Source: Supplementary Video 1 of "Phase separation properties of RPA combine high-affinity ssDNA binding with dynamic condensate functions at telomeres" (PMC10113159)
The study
The authors use a light-controlled system in living human cells, together with purified protein, to examine how RPA molecules associate with one another and what this means for RPA function. RPA is a complex of three subunits: RPA1, RPA2 and RPA3.

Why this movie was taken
It is part of the first description of RPA2 in the light-controlled system. U-2 OS cells transiently expressed, for 24 hours, human RPA2 fused to mCherry and Cry2, a blue-light-responsive module used to test whether an attached protein self-assembles. The grey signal should be mCherry, so it reports where the fusion protein is; the frames carry no channel label. One representative cell is shown in a single panel, by live widefield-type imaging (×20 air objective, 37 °C), with blue-light exposure during the recording. One frame every 15 s for 6 min; clock in min:s. Whether the first frame precedes any blue light is not stated. Scale bar 10 µm.

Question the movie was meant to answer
Does the distribution of the RPA2 fusion protein change during blue-light exposure, and if so how, where and when?

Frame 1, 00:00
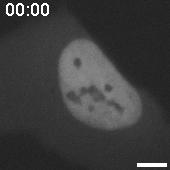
RPA coats single-stranded DNA exposed during replication and repair, protecting it and serving as a platform for other proteins. RPA2 is its middle subunit, normally held in a trimer with RPA1 and RPA3, and it carries a flexible, phosphorylatable N-terminal tail. Here the cell makes RPA2 joined to mCherry and Cry2. Blue light makes Cry2 oligomerise, raising the local valence of whatever it carries; an attached protein prone to self-association can then grow into visible assemblies, whereas Cry2 alone often clusters only weakly in other work. The experiment therefore asks whether RPA2 assembles when given this push.

At this moment the fusion is dispersed and mobile enough, presumably, to fill the nucleoplasm almost evenly. It is concentrated in the nucleus, with only a faint cytoplasmic pool, as expected for a protein imported to work on DNA. The rounded and lobed regions that hold less of it are most likely nucleoli, dense ribosome-making compartments that RPA2 enters poorly, though no nucleolar marker confirms this. No bright foci stand out, so there is no sign yet of light-induced assemblies or of large replication or damage foci; clusters too small for this ×20 objective to resolve could still exist. The fusion's partnership with endogenous RPA1 and RPA3 cannot be judged from mCherry alone.

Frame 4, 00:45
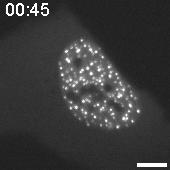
The RPA2 fusion is condensing out of the nucleoplasm into assemblies, probably because light-activated Cry2 links the molecules into clusters that RPA2's own self-association then stabilises and enlarges. By 00:15 small foci already crowd the whole nucleoplasm; by 00:45 they are brighter and better separated, while the haze between them has dimmed. This points to redistribution of existing protein, since seconds are too short for meaningful new synthesis. Widespread seeding comes first, then growth, by recruiting dispersed molecules and possibly by neighbouring clusters merging or small ones dissolving, which 15 s sampling cannot separate.

The presumed nucleoli remain largely free of foci, and the cytoplasm forms none visibly, probably because its fusion concentration is too low for assembly. Near-simultaneous onset throughout the nucleus fits a light trigger better than scattered replication or damage sites, though DNA could still influence where clusters seed. Without Cry2 alone for comparison, RPA2's contribution remains inferred, and foci alone do not show whether they are liquid.

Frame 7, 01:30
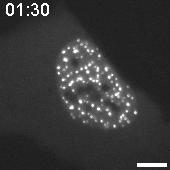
The RPA2 assemblies have moved from forming to coarsening: neighbours join, leaving fewer, larger foci. Near the nuclear edge, two separate foci draw together and become one larger body by 01:30. Beneath the largest presumed nucleolus, a small cluster shortens into a bar at 01:15 and then a compact focus, while a doublet at the opposite end of the nucleus also rounds up. This strengthens the case for merging, which I earlier left open, although foci overlapping in depth or touching below the ×20 resolution could mimic it. Rounding within about 15-30 s suggests liquid-like material, but does not prove it.

The dispersed pool changes much less than during onset, so most rearrangement is now probably between existing assemblies, with some small ones perhaps dissolving. Many foci keep their neighbours, probably because surrounding chromatin limits their travel and makes merging local. Several line the borders of presumed nucleoli, whose interiors still largely exclude them; confinement could explain this without specific binding.

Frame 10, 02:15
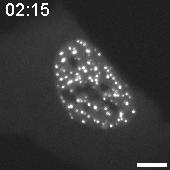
The RPA2 assemblies keep coarsening, but now more slowly and not only in one direction. Toward the upper end of the nucleus, neighbouring foci close into a doublet by 01:45 and one compact body by 02:15. In the central nucleoplasm, a stacked pair joins around 02:00 and rounds up within another 15 s, as expected if surface tension drives fusion.

Other assemblies behave differently. Two apparently single foci, near opposite nuclear edges, resolve into pairs, and an arc above the largest presumed nucleolus breaks into smaller foci, while the bar beside it stays elongated for the full 45 s. Some bodies I read as merged may therefore only have been touching, or overlapping in depth, so my liquid-like reading needs more caution. Stiffer material or surrounding chromatin could slow rounding.

The dispersed pool and nucleolar exclusion barely change, and the cytoplasm still forms no visible foci, so the system is probably near balance between free and assembled RPA2.

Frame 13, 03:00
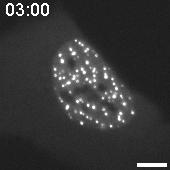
The RPA2 assemblies are still coarsening, now through slow, local mergers between neighbours. Beside the right-hand presumed nucleoli, adjoining foci become a bar by 02:30 and one large, compact body by 03:00. At the lower left nuclear edge, a doublet ends as a single oval. Along the opposite edge, a large focus draws in its smaller neighbour but has not yet rounded.

Proximity is not enough, however: two close pairs in the central nucleoplasm stay distinct for the full 45 s. Intervening chromatin, separation in depth or stiff material could each hold them apart. A rounded central focus also becomes elongated again, and one near the upper end resolves into two, so some of the rounding I described earlier probably did not mark a completed fusion.

Foci largely keep their neighbours as the nucleus shifts slightly, consistent with chromatin restraining them. Dispersed RPA2 and nucleolar exclusion barely change, favouring rearrangement of existing assemblies over substantial new condensation.

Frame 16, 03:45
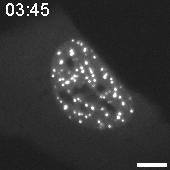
The RPA2 assemblies are still coarsening slowly, by contact between close neighbours rather than new condensation. Near the upper end of the nucleus, two large foci come into contact by 03:30 but remain a lobed body at 03:45, while the doublet beside them becomes one compact focus. In the central nucleoplasm, two foci line up into a bar by 03:45.

Contact does not guarantee fusion. The oval at the lower left edge, which I read as a finished merger, resolves into two at 03:30 before looking single again, so it was probably two bodies touching or overlapping in depth. The large body along the opposite edge is still elongated, and a close central pair remains distinct. Slow relaxation or chromatin restraint could explain both.

Next to the right-hand presumed nucleoli, most of the small foci shift and regroup but lose little brightness, so they are not visibly being consumed by the large focus beside them. Only the small one just above that focus stops being separate at 03:45, either joined to it or hidden by its glare. The dispersed pool and nucleolar exclusion are essentially unchanged, again suggesting exchange near balance.

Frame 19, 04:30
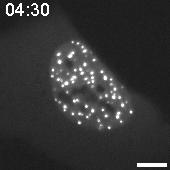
The RPA2 assemblies continue to coarsen by local fusion, and some slow contacts now complete. In the central nucleoplasm, the bar shortens by 04:00 and is a compact focus by 04:15, staying so at 04:30. The elongated body along the right-hand nuclear edge also becomes a compact oval, over a minute after it drew in its neighbour. Slow relaxation therefore explains that body better than permanent arrest. Beside the right-hand presumed nucleoli, a stacked pair becomes one brighter focus by 04:30.

Other contacts do not resolve: the lobed body near the upper end turns and stretches without rounding, the close central pair stays distinct, and the lower left oval separates into two again, supporting my reading of two touching or overlapping bodies. Such varied outcomes suggest viscous, liquid-like assemblies whose contacts are probably limited by local chromatin, although differences in material age or depth could contribute.

The dispersed pool, nucleolar exclusion and focus-free cytoplasm are essentially unchanged.

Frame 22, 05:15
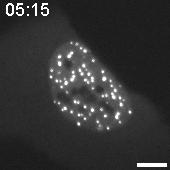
Coarsening of the RPA2 assemblies is now very slow: neighbours still meet, but over these 45 s most contacts reverse or persist as lobed bodies. In the central nucleoplasm, stacked foci draw into a chain by 05:00, then the uppermost separates again while the two below it stay joined as an elongated body. A touching pair beneath the largest presumed nucleolus parts by 05:00 and draws close again at 05:15 without fusing, and the lower left pair looks single at 04:45 before resolving into two. The lobed body near the upper end, and another toward the opposite end, still do not round.

Relaxation can still finish, as the oval along the right-hand edge becomes rounder. Beside the right-hand presumed nucleoli, however, a bright focus keeps a small lobe that is distinct by 05:15, so a compact look in one frame is weak evidence of fusion.

Slow, constrained chromatin motion probably brings foci together and pulls them apart before they coalesce; stiffening with age or overlap in depth could also contribute. The dispersed pool and nucleolar exclusion are unchanged.

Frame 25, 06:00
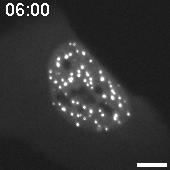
The RPA2 assemblies can still fuse six minutes in, but most contacts remain provisional. Beside the right-hand presumed nucleoli, two separate foci touch at 05:45 and form one larger, compact body by 06:00. This argues against uniform hardening with age, though the product has been seen in only one frame.

Elsewhere, the lobed body near the upper end parts into two foci, so it was probably a prolonged contact between two bodies rather than a slowly relaxing fusion. Near the right-hand edge, the small lobe on a bright focus leaves it and appears to join the neighbour above, an exchange of partners. The central elongated body loosens at 05:30, draws together at 05:45, then resolves into two again by 06:00. To its left, another pair also loosens at 05:30 but closes into one compact body by 06:00. The lobed body toward the opposite end still has not rounded.

Dispersed RPA2, nucleolar exclusion and the focus-free cytoplasm persist. The redistribution was therefore fast, nuclear and sustained, followed by slow local coarsening, probably limited by chromatin. Reversibility without light and RPA2's contribution beyond Cry2 remain untested here.

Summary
RPA protects single-stranded DNA during replication and repair. Here, its RPA2 subunit carries mCherry and Cry2, which oligomerises in blue light and raises the local valence of RPA2. At 00:00 the fusion is dispersed through the nucleoplasm, weaker in the cytoplasm and low in the presumed nucleoli. By 00:15 small foci crowd the nucleoplasm. By 00:45 they are brighter, and the haze between them has dropped by about a fifth while average nucleoplasmic fluorescence stays nearly constant, so existing molecules have moved into assemblies. The weak signal over the presumed nucleoli drops too, but the cytoplasmic signal does not, so the foci draw mainly on the nuclear pool. Coarsening follows. Neighbours merge, and some small foci probably dissolve, taking the resolvable foci from roughly 100–125 at 00:45 to 70–75 at 03:45. The decline then slows, to 60–70 at 06:00. Some contacts round up within 15–30 s and others take over a minute, while many stay lobed or part again. The haze levels off after about 02:15, suggesting near balance between free and assembled protein. Foci mostly keep their neighbours, probably because chromatin restrains them. Other light-induced condensates in U-2 OS nuclei also form within a minute and then coarsen at a pace set partly by chromatin (PMC12254321).

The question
Yes, the distribution changes. The RPA2 fusion goes from nearly even at 00:00 to many nucleoplasmic foci by 00:15, clearer by 00:45, and the foci persist to 06:00. They form throughout the nucleus but are largely absent from the presumed nucleoli, with none visible in the cytoplasm. The movie answers how, where and when clearly for this one cell, to within 15 s for onset. It only partly answers why. There is no dark or Cry2-only control, the timing of the light is not stated, and the light is not seen to be withdrawn. In other work mCherry-Cry2 alone clusters little, but small changes to Cry2's end can make it cluster strongly (PMC5482817), so RPA2's own contribution, like reversibility, remains untested here. Merging, as at 05:45–06:00, suggests liquid-like behaviour without proving it. In the paper's companion video, droplets of purified trimeric RPA fuse and round within about 10 s. That shows RPA can form liquid droplets without Cry2, but under different conditions.

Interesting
First, many touching foci separate again, such as the lobed body near the upper end by 06:00. Chromatin tethering or stiff material could block fusion. I am moderately sure of the separations, since overlap in depth and saturated bright cores can mimic contact, and unsure of the cause. Fast three-dimensional imaging with labelled chromatin, plus photobleaching recovery in young and old foci, would help.

Second, foci stay out of the presumed nucleoli, and some appear to line their borders. Yet foci are no more frequent within 2 µm of those borders than random nucleoplasmic positions would be, so simple exclusion is enough and the movie gives no sign of perinucleolar affinity. I am fairly sure of the exclusion; a weak affinity in one cell could be missed. A nucleolar marker and more cells would test it.

Third, foci form only in the nucleus, where the fusion is more concentrated. This could reflect a concentration threshold, or help from nuclear DNA or partners. The pattern is clear, the cause a guess. Which part of RPA drives assembly is also open: reports credit either RPA2's disordered N-terminal tail or RPA1's N-terminal domain (PMC13255724). Cells with varied expression, a cytoplasm-retained fusion, and tail-deletion and DNA-binding mutants would separate these.

